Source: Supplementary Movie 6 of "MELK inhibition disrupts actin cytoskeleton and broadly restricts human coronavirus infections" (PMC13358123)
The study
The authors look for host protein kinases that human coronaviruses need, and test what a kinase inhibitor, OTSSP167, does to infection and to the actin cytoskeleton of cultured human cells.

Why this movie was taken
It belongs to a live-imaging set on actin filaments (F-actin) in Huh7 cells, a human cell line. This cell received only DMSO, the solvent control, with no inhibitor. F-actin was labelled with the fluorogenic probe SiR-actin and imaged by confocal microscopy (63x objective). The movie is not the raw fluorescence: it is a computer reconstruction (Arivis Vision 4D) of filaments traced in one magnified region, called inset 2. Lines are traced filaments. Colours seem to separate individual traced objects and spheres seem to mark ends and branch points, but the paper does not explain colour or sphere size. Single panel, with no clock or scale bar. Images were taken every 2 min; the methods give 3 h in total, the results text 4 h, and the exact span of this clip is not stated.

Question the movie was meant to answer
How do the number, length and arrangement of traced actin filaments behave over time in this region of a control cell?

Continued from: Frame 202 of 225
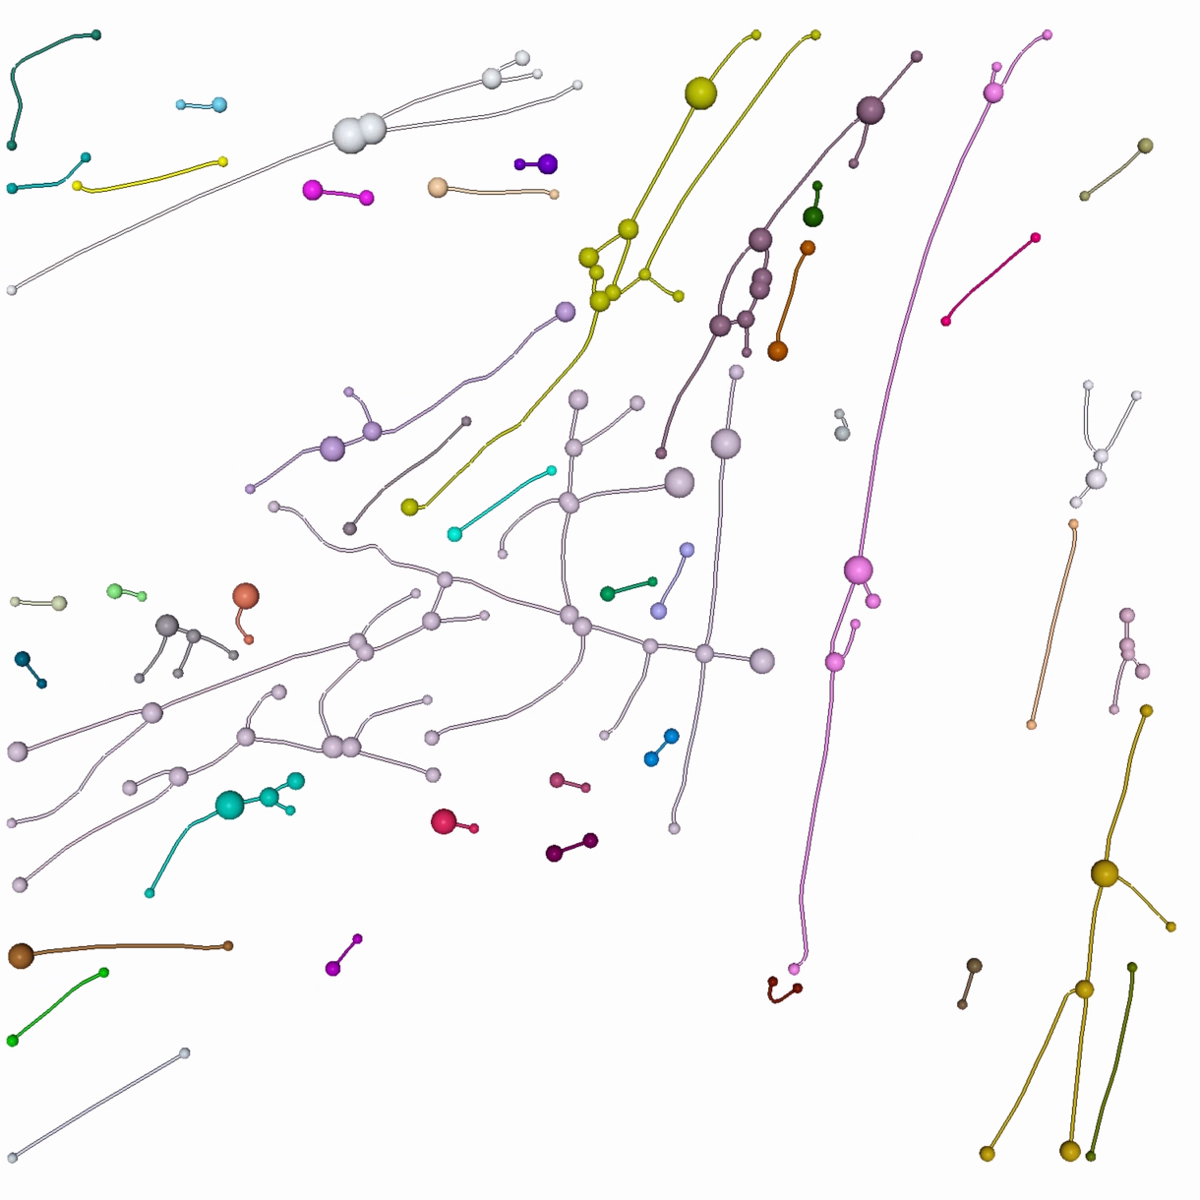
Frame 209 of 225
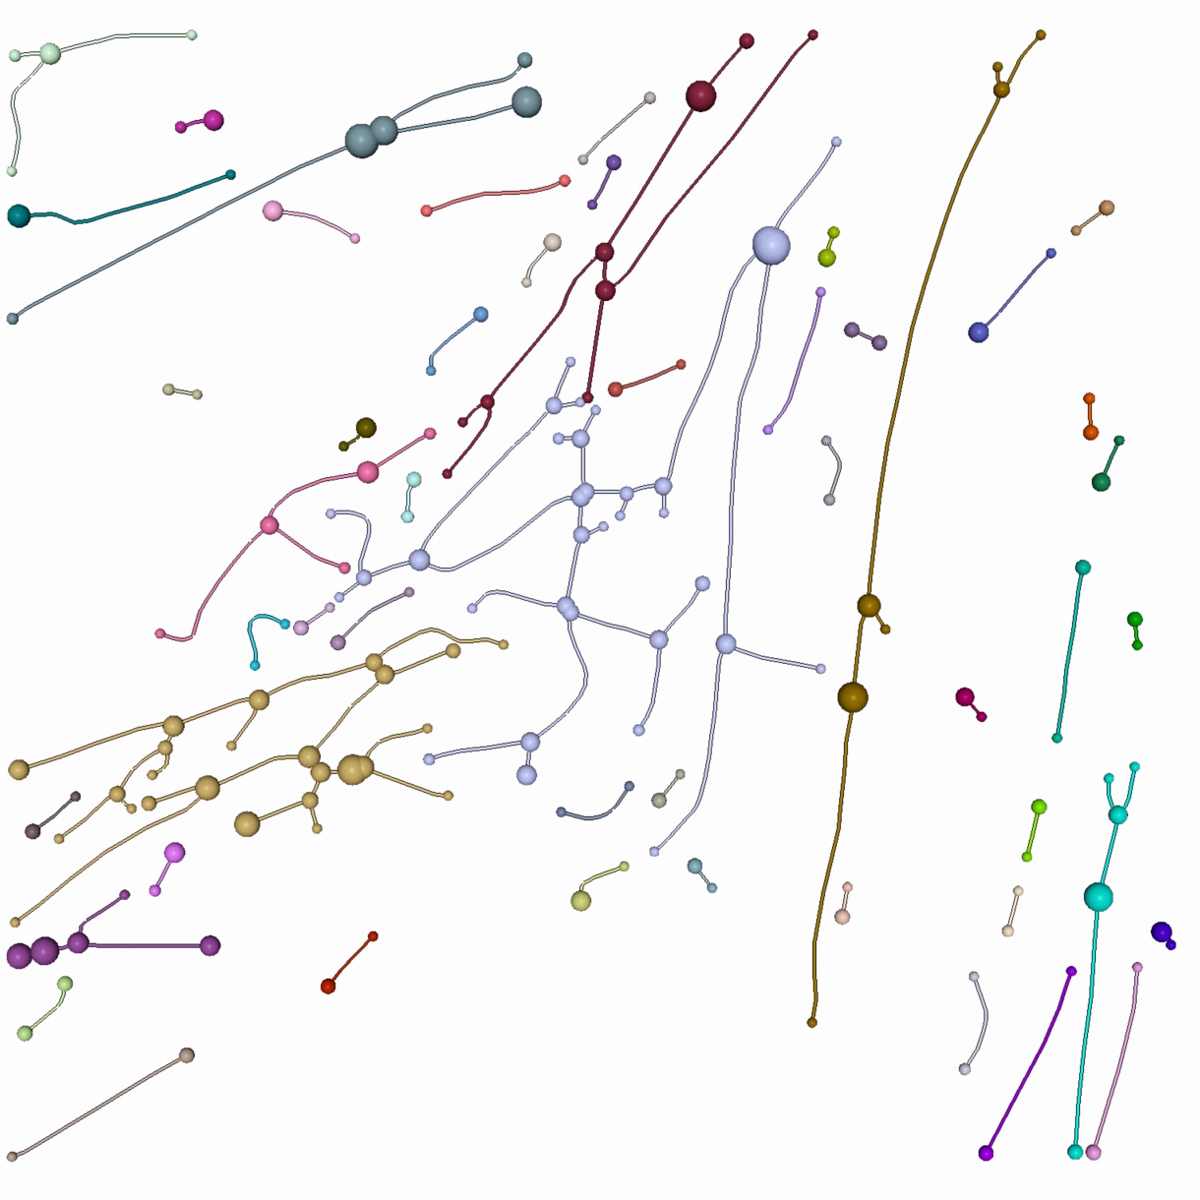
The control cell shifts its oblique trunk's connections from the lower parallel bundles toward the fork. The lower bundles detach as a largely intact network and remain separate. Their former connector first joins bundles higher up, then leaves only a short stub, as partner exchange or fading of a thin link would produce.

Meanwhile, the fork regains its long tail early and keeps it, so the earlier separation was not lasting. The tail's crossing with the trunk's branch opens, closes and opens again along the same line, favouring overlap. Only at the end does the fork's other arm meet a side arm of the trunk, so that link's stability is unknown. The trunk's end-to-end union with the upper array is again brief.

Beyond the tail, the long steep strand keeps its course while its small spur slides steadily toward the base. The trunk hardly moves, so actin flow or a sliding overlap is likelier than stage drift.

The far-edge Y-junction I called stable repeatedly opens. Objects rise to about fifty, largely through splitting and short pieces.

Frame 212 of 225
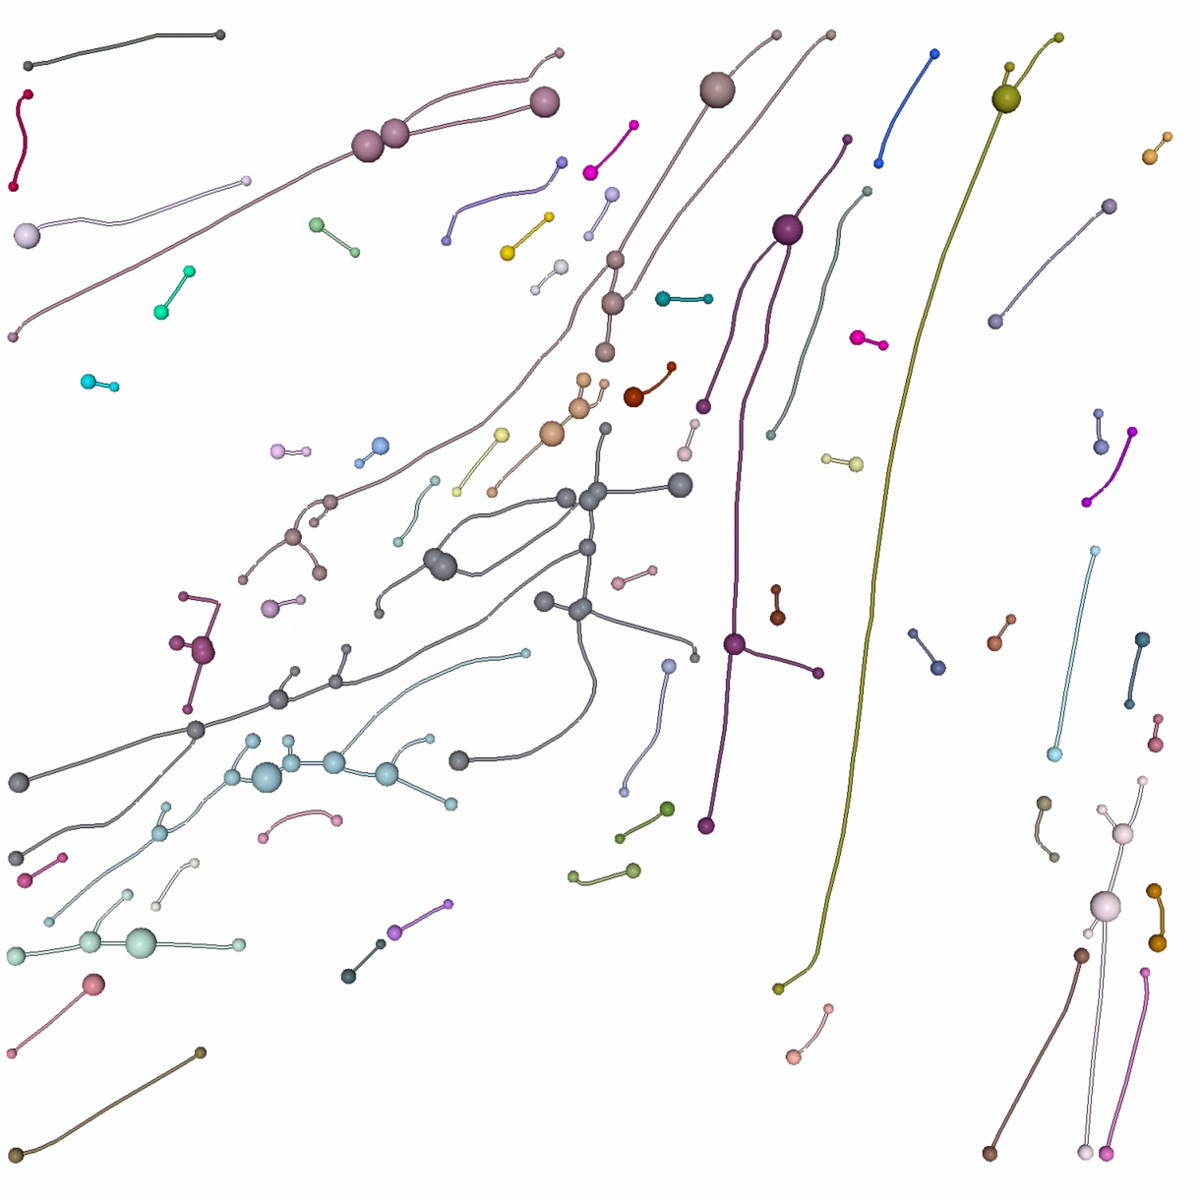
The control cell's oblique bundles redistribute their traced connections within a single 2 min imaging interval. The lower parallel network divides: its upper bundle now runs diagonally to the trunk as one long strand, while the rest stays a separate branched network, so the detachment I described last time did not last for the whole set. End-to-end joining of short pieces already lying on that diagonal fits better than wholly new assembly at this speed, and dim actin crossing the tracing threshold would look the same.

The fork loses its new link with the trunk's side arm at once, which shows how marginal that traced link is. Its long tail ends higher, without its curved tip, through disassembly or loss of focus. This cell's bundle from the upper corner joins a branched neighbour end to end, too recently to call stable.

The merged steep strand persists but loses its sliding spur, so that contact was temporary. Bundles shift slightly together, as drift would do. Objects jump from the high forties to the high fifties while total traced length stays the same, so the rise is fragmentation and not a gain in F-actin.

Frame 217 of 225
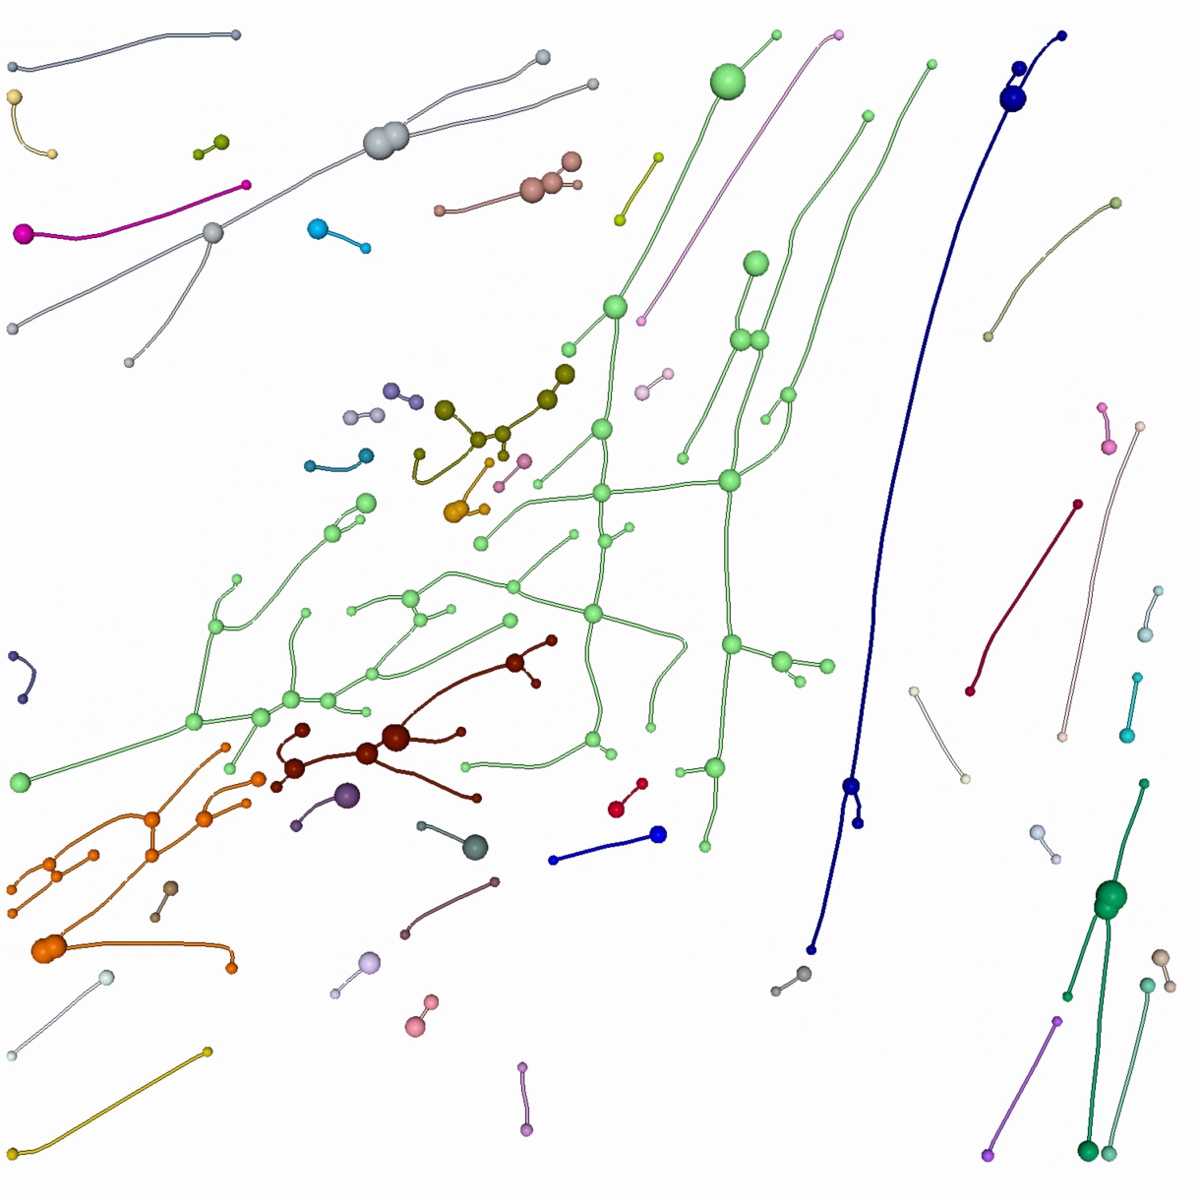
The control cell's upper bundle, oblique trunk and fork are traced as one large network as contacts change between bundles that mostly hold position. The upper bundle first meets the trunk again and gives up its long descending strand, whose fragments later lie near the old course, suggesting thinning or faint detection. The diagonal strand I described last time leaves the trunk almost at once; a different, kinked bundle later reconnects that group.

Two aligned segments beside the fork join end to end and onto its tail, and this third arm lasts to the end of the interval. The fork's two original arms then connect only by a short bridge lower down, as unzipping or loss of one arm's upper stretch would produce. The trunk's side arm reaches the fork only at the end in the traces. It follows the upper straight rod, which meets the fork throughout in fluorescence, so this is a lasting contact newly detected.

In the neighbouring cell's array, an isolated segment lengthens, then attaches as a branch, consistent with assembly plus crosslinking or with brightening. The merged steep strand loses its curved tip. Objects fall to the low forties, largely through merging, while traced length rises slightly, so F-actin is not being lost.

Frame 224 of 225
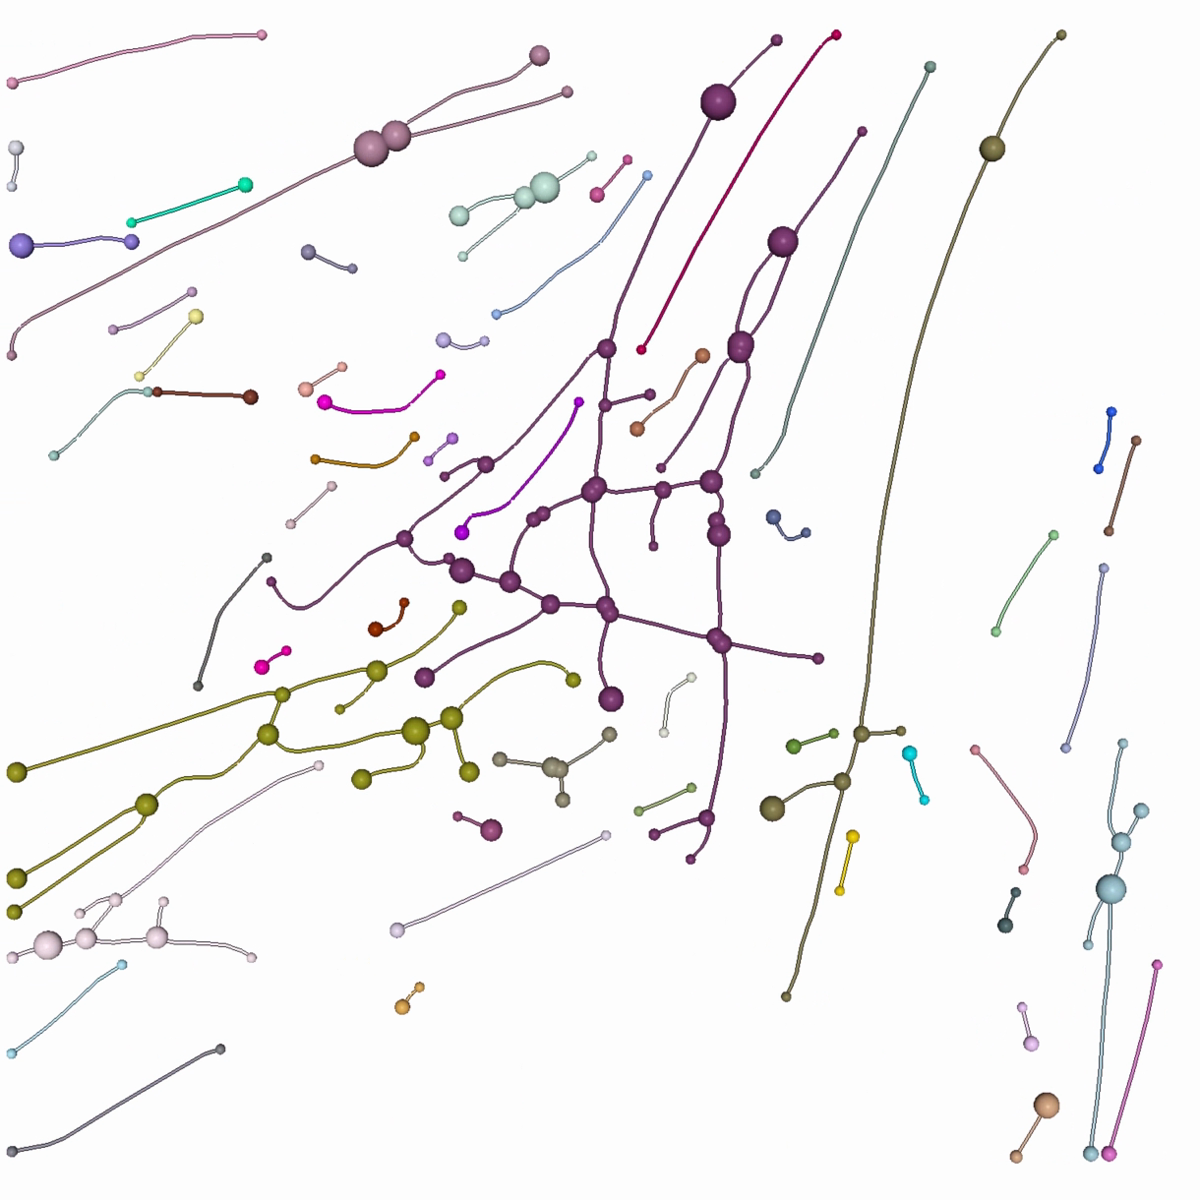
The control cell holds a lasting mesh of crossing bundles at its core while a faint curved bundle spreads beneath it. In fluorescence this curve, already begun before this interval, now brightens and reaches across the base of the mesh to the merged steep strand; the traces catch it only as separate segments and spurs on that strand. It could be another transverse band assembling, or one coming into focus.

A long side arm also forms from the upper trunk toward the oblique group. A short stub lengthens stepwise, takes up actin segments already near its path, then reconnects lower on the trunk. End-to-end joining explains this better than wholly new assembly; dim stretches crossing the tracing threshold would look alike.

The lower parallel bundles leave the trunk early and stay apart, later regrouping among themselves. Two rods cross between trunk and fork: the lower stays traced across the fork's tail, while the trace of the upper is lost and returns although its fluorescence persists. Their straight courses suit overlap as well as crosslinking. Late on, the trunk's curved lower end breaks, leaving a piece near its old course, so thinning or a detection gap is likely.

The fork's third arm and the neighbouring cell's new branch detach early. The merged steep strand regains length at its lower end. Objects rise to about fifty, partly through splitting: long bundles endure while traced contacts change.

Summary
The actin network of this Huh7 control cell first gains bundles, then reshapes them. SiR-actin reports only polymerised actin, each trace is probably a bundle, and the parallel bundles at the top belong to a neighbouring cell. The clip has 91 time points at 2 min, so it covers 3 h, each repeated for two or three frames.

In the first hour, oblique bundles and steep bundles along the free edge thicken and multiply. From about frame 94 a transverse band links the oblique bundles to a fork of radial fibres, brightens until about frame 124 and moves toward the cell interior at about 0.24 µm per minute, bending the fibres attached to it. Its behaviour resembles the transverse arcs of U2OS cells (PMC4714978), with myosin II a probable but unlabelled motor. The band fades on the fork's side by about frame 149 as the fork's two arms straighten and lengthen, and these arms merge from frames 164 to 202. By the end straight rods cross the trunk and fork in a lasting mesh, while the edge bundles are mostly shorter pieces.

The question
The movie answers this for one region. Traced objects rise from about twenty at the start to about fifty at frame 74, then fluctuate between the high thirties and high fifties without a sustained trend. Total traced length roughly doubles by frame 27, reaches more than three times its starting value by frame 74 and nearly four times by frame 112, then stays fairly level. Fluorescence of the region also rises about threefold while two neighbouring cells change much less, so this cell probably gains bundled F-actin early, although focus and uneven probe uptake cannot be excluded. Late jumps in number, such as frames 209 to 212, occur at constant length and reflect splitting. In arrangement, oblique order gives way to steeper bundles and a mesh. Many traced links flicker although the bundle is continuous in fluorescence, so traced connections overstate turnover. One control region cannot show an inhibitor effect.

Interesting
1. The fork's arms become one strand from the top downward (frames 164–202). In fluorescence the strands draw together from over 1 µm apart before merging, and their combined signal is largely retained, so zippering is favoured over fading of one. Confidence is fairly high for the merger, low for the agent. Labelled α-actinin advancing with the junction would test crosslinking.

2. The transverse band moves inward while the neighbouring cell's bundles stay put, and the fork's arms lengthen behind it. It may be a contractile arc that pulls on radial fibres fed by assembly at their adhesions. Confidence is high for the movement, moderate for that reading. Myosin II inhibition, paxillin imaging and laser cutting of the band would test it.

3. A Y-junction slides toward the base from frame 107, its bend travelling with it, while the outer bundle's upper junction hardly moves. Unzipping under tension fits best; a sliding contact remains possible. Confidence is moderate. Cutting one arm and watching whether the bend relaxes would separate these.

